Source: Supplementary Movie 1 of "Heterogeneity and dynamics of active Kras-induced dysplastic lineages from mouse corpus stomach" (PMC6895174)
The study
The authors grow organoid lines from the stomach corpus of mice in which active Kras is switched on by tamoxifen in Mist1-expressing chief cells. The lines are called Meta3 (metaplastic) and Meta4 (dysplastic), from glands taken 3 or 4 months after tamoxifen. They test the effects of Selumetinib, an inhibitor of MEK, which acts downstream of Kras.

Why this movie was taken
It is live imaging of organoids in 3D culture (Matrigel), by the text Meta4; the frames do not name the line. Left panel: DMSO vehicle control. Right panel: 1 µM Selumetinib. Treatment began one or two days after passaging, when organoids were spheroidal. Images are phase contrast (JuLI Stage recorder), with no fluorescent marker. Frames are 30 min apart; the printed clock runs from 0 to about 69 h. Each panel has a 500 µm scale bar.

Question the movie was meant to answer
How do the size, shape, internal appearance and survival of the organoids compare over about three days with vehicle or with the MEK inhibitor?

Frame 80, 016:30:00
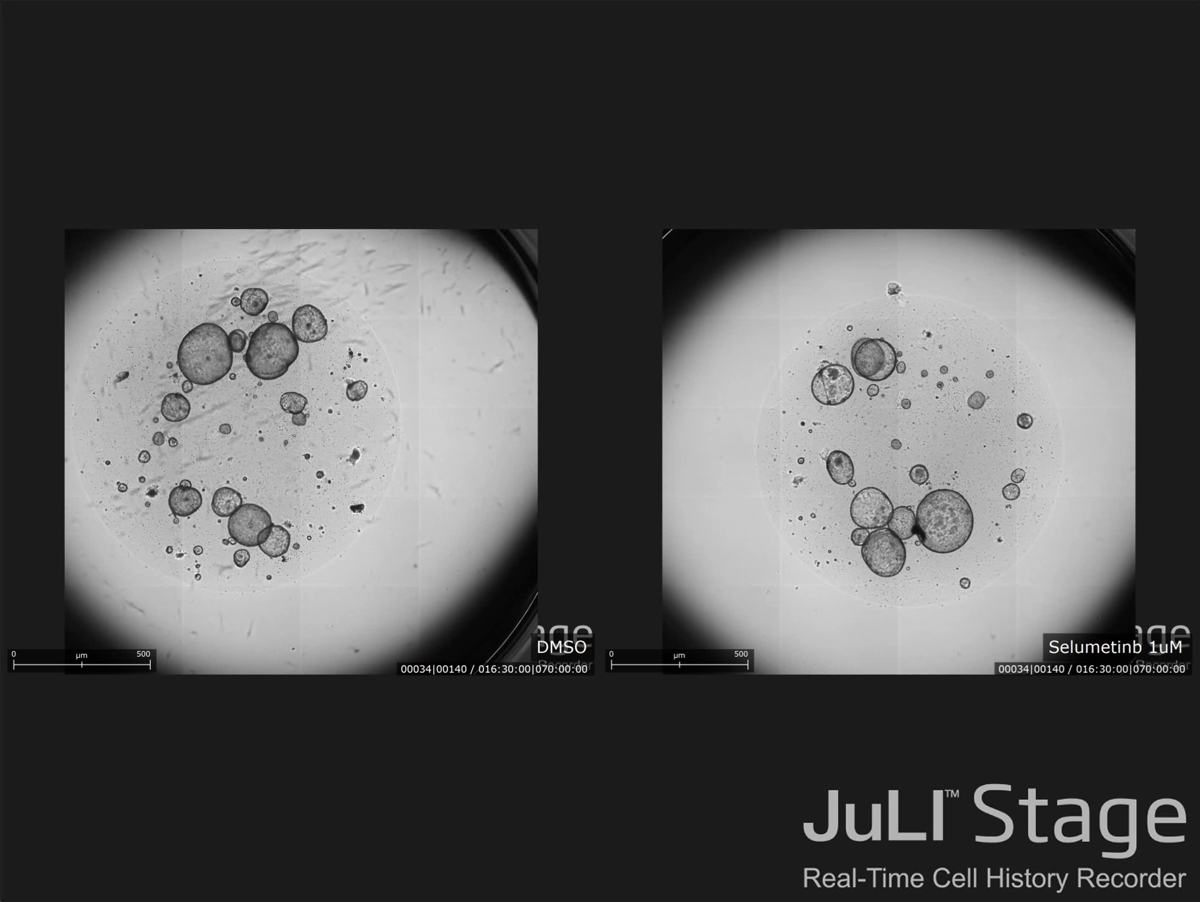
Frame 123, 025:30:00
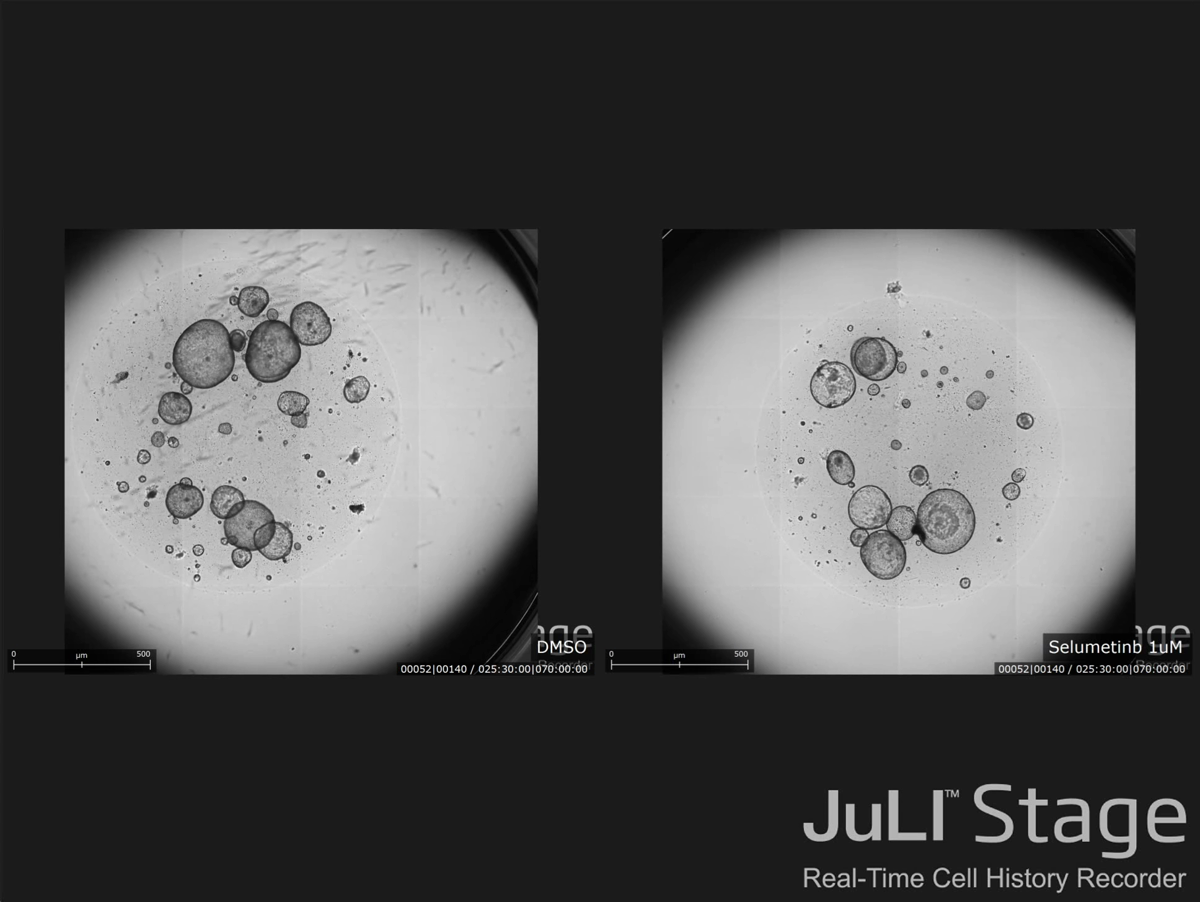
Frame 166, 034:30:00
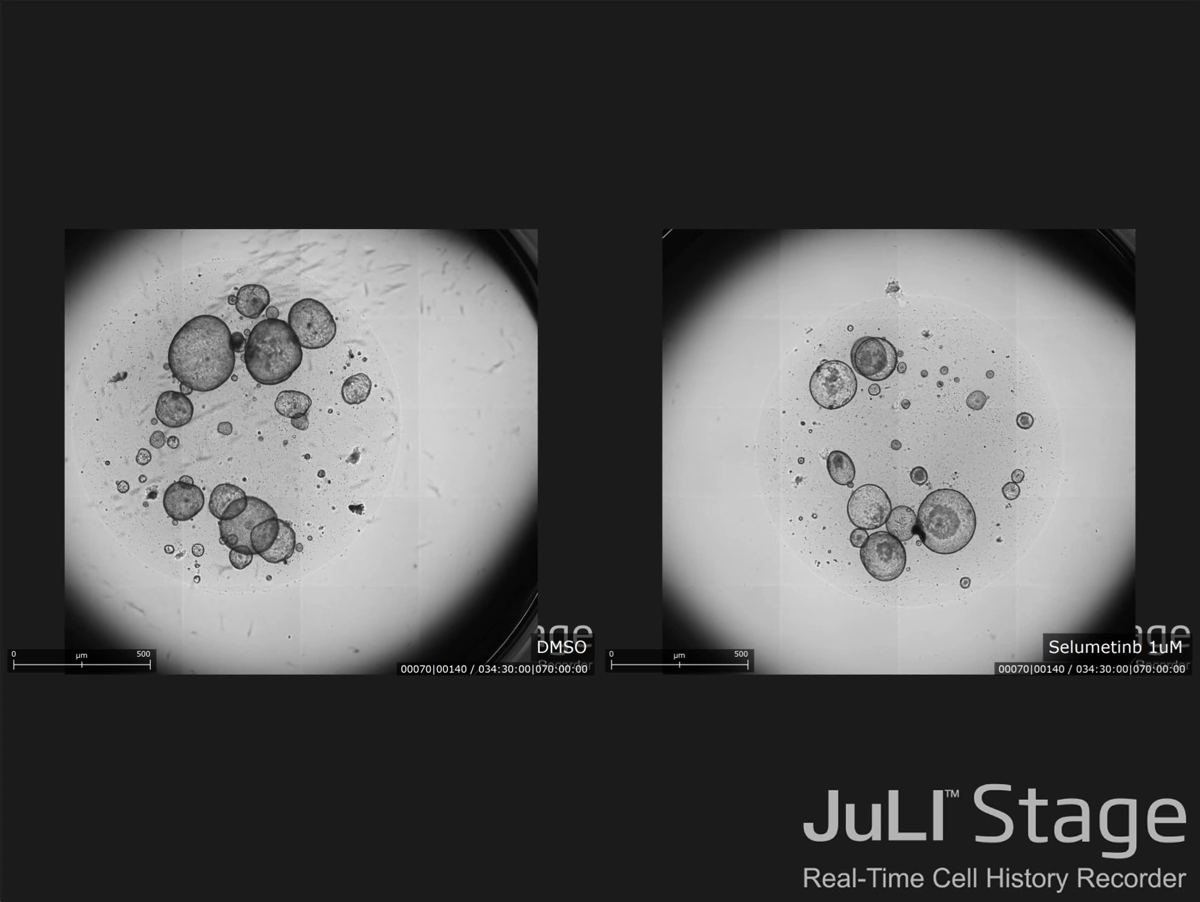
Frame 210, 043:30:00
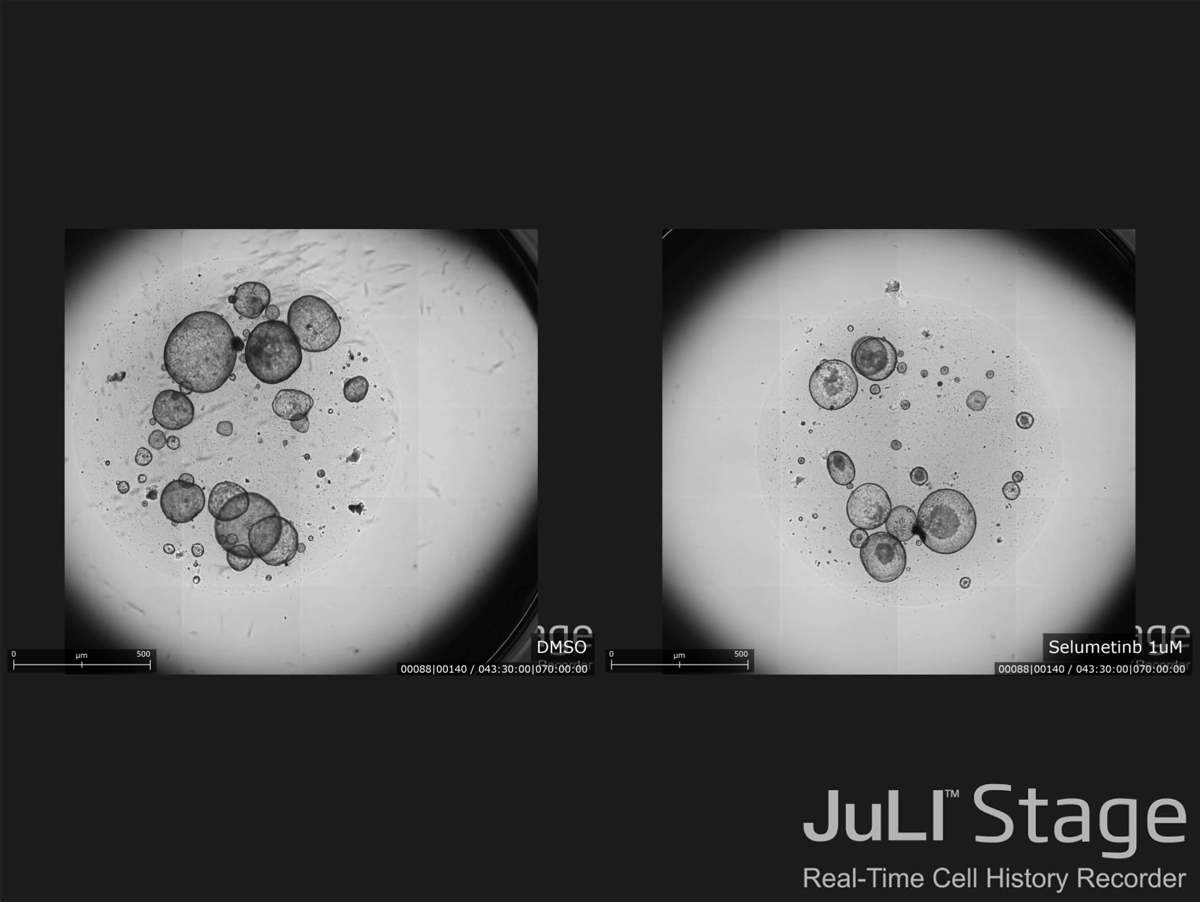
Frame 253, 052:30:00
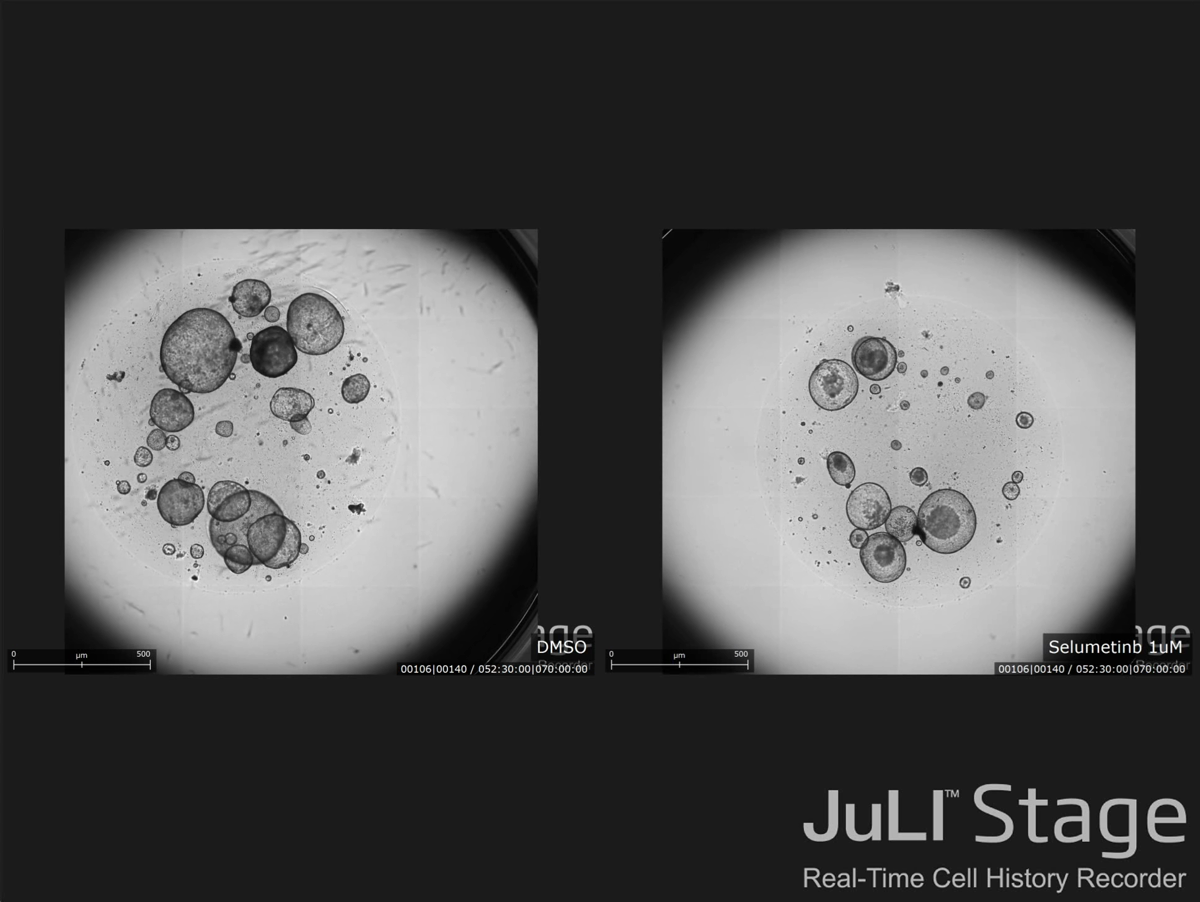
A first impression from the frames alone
Opacification and lumen loss seem to pass from a squeezed small organoid to the neighbours touching it. Seen: the wedged organoid darkens first (about 11-16 h) and is compact and opaque by about 41 h. The second-largest cyst beside it becomes patchy, then shrinks from about 40 h and ends nearly black. From about 54-58 h the largest cyst, on the other side, gains a dark streak and patches at the same contact. Vehicle cysts away from this site stay pale. Inference: damage, released contents or local mechanical stress may spread through contact. Three coincident fates in a crowded group are also possible. The treated well also has a dark wedge between large cysts from the start, yet those neighbours do not collapse, so contact alone is not enough unless the drug protects them.

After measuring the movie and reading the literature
Touch does not clearly spread organoid collapse
In untreated stomach organoids, a small squeezed organoid and then a large neighbour shrink and turn black, but of six organoids touching a collapsed one only one collapsed for good (a second deflated in the last interval), and one with no large neighbour also deflated, so this single drop gives no good evidence that collapse spreads by touch.

What cannot be tested comes first: this is one drop, in projection, with no death marker, and Supplementary Movie 2 has only single organoids.

In the vehicle well a small organoid, the wedge, sits between the two largest cysts. It dims gradually, shrinks in abrupt steps at 16.1, 21.1 and 37.6 h, and ends as a black body. The cyst on its right, R, grows until 40.2 h, then shrinks to 0.36 of its peak projected area and turns black, having been darkest on the wedge side beforehand. From the forties of hours the largest cyst, L, darkens on its wedge-facing side and a dark finger lengthens into its outline. All this is seen.

Two parts of the first reading fail. L never loses its lumen; its area rises to the last frame. And cysts N, W and S1, which do not touch the wedge or R, also darken.

Spread by contact is inferred, and the counts do not support it. Of six organoids touching a collapsed one in projection, one collapses lastingly (R), against none of the 22 others listed (p = 0.21). Counting any deflation gives two of six against one of 22 (p = 0.11), because a small body beside R deflates in the final interval. The direction leans toward contact, but the numbers are small and the case was picked after seeing it. Three of the six, L, NE and a small organoid above R, keep growing. Organoid E, with no large neighbour, deflates and darkens at 39-42 h, reinflates, and deflates again at the end. About 5% of listed pairs touch, and the wedge touches 3 of 28, so two adjacent collapses are not surprising. R's one-sided darkening is not cleanly later than the wedge's, since both change from the start.

I favour independent deflation and degeneration in a crowded group, about 70%. Local crowding may contribute; contact spread remains about 12%. Part of R's blackness may be its wall packed into a smaller area, so opacity does not prove death.

Sudden collapse with re-expansion, and degeneration by shrinkage, are described in pancreas and cholangiocarcinoma organoids (PMC7903752). The source prints the endpoint of this very field in Fig. 4a, but the passages found do not discuss it; its supplements show opaque vehicle organoids in later cultures. What is left as new is a timed description of one sequence. A confocal stack would tell whether the finger enters L or lies over it.

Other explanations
(A) Damage or contents passed by contact from the wedge to R and L, about 12%. For: sequence, facing dark zones, finger into L, late deflation of rl. Against: 4 of 6 contacts stay open to the last frame and 3 of them grow; E deflates with no large neighbour.
(B) Local crowding or compression, about 20%, not exclusive of the main account. For: the wedge sits between two expanding cysts; a crowded treated organoid deflates; some patches in N and W lie roughly toward neighbours that are not collapsed. Against: the most overlapped vehicle group (B, S2 and partners) grows without collapse; S1 and M show no consistent direction.
(C) Multilayered living dysplastic epithelium as the identity of the patches, about 25%, untested here. For: the paper describes multilayered Meta4 areas, and Fig. 5d shows thick, cell-filled vehicle organoids in agar. Against for R: fast shrinkage.
(D) Optical overlap, focus or codec artefact: under 5% for R and the wedge (outline changes while neighbours do not); about 30% for the streak, which could lie above or below L.
(E) Whole-well trigger, about 10%. For: wedge step 37.6 h, E 39-41 h, R 40 h; E and rl both deflate in the last interval. Against: the other seven large vehicle cysts show no common break at 40 h; top, rt and c are unchanged in the last interval.

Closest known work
Nearest: PMC7903752 (opened, passages), long-term imaging of pancreas and cholangiocarcinoma organoids. Same: sudden collapse and re-expansion (size oscillation), more frequent in small organoids; degeneration as overall shrinking; fusion of touching organoids. Differs: other tissues; no spread of collapse in the passages read; degeneration there came after about 100 h without medium exchange.
PMC11947162 (opened, passages): ferroptosis spreads between touching cells; gives the idea plausibility at cell scale only.
PMC8278394 (not opened; abstract opening): cancer cells eliminate wild-type cells in mixed organoids; here separate organoids of one culture.
PMC6895174 (source, opened): endpoint shown, sequence not described.
Left as new: only the timed description of one wedge-R-L sequence and the dark finger into L; no established mechanism.

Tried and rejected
My first draft said five of six contacts kept their lumen and that the small bodies beside R stayed pale. Tracking them showed rl deflating in the last interval, so that claim was narrowed and contact spread raised from 7% to 12%. Direction of darkening in 8 cysts against neighbour direction: inconclusive, overlap shadows and small n. Scale bar extraction failed, so sizes stay in pixels. The <75 grey threshold merged the wedge with L's rim; <40 was used instead. The outline tracker is unreliable for small bodies that still touch R (before about 51 h) and for the first 5 h; images in checks were the check. Searches for death spreading between organoids found no direct match.

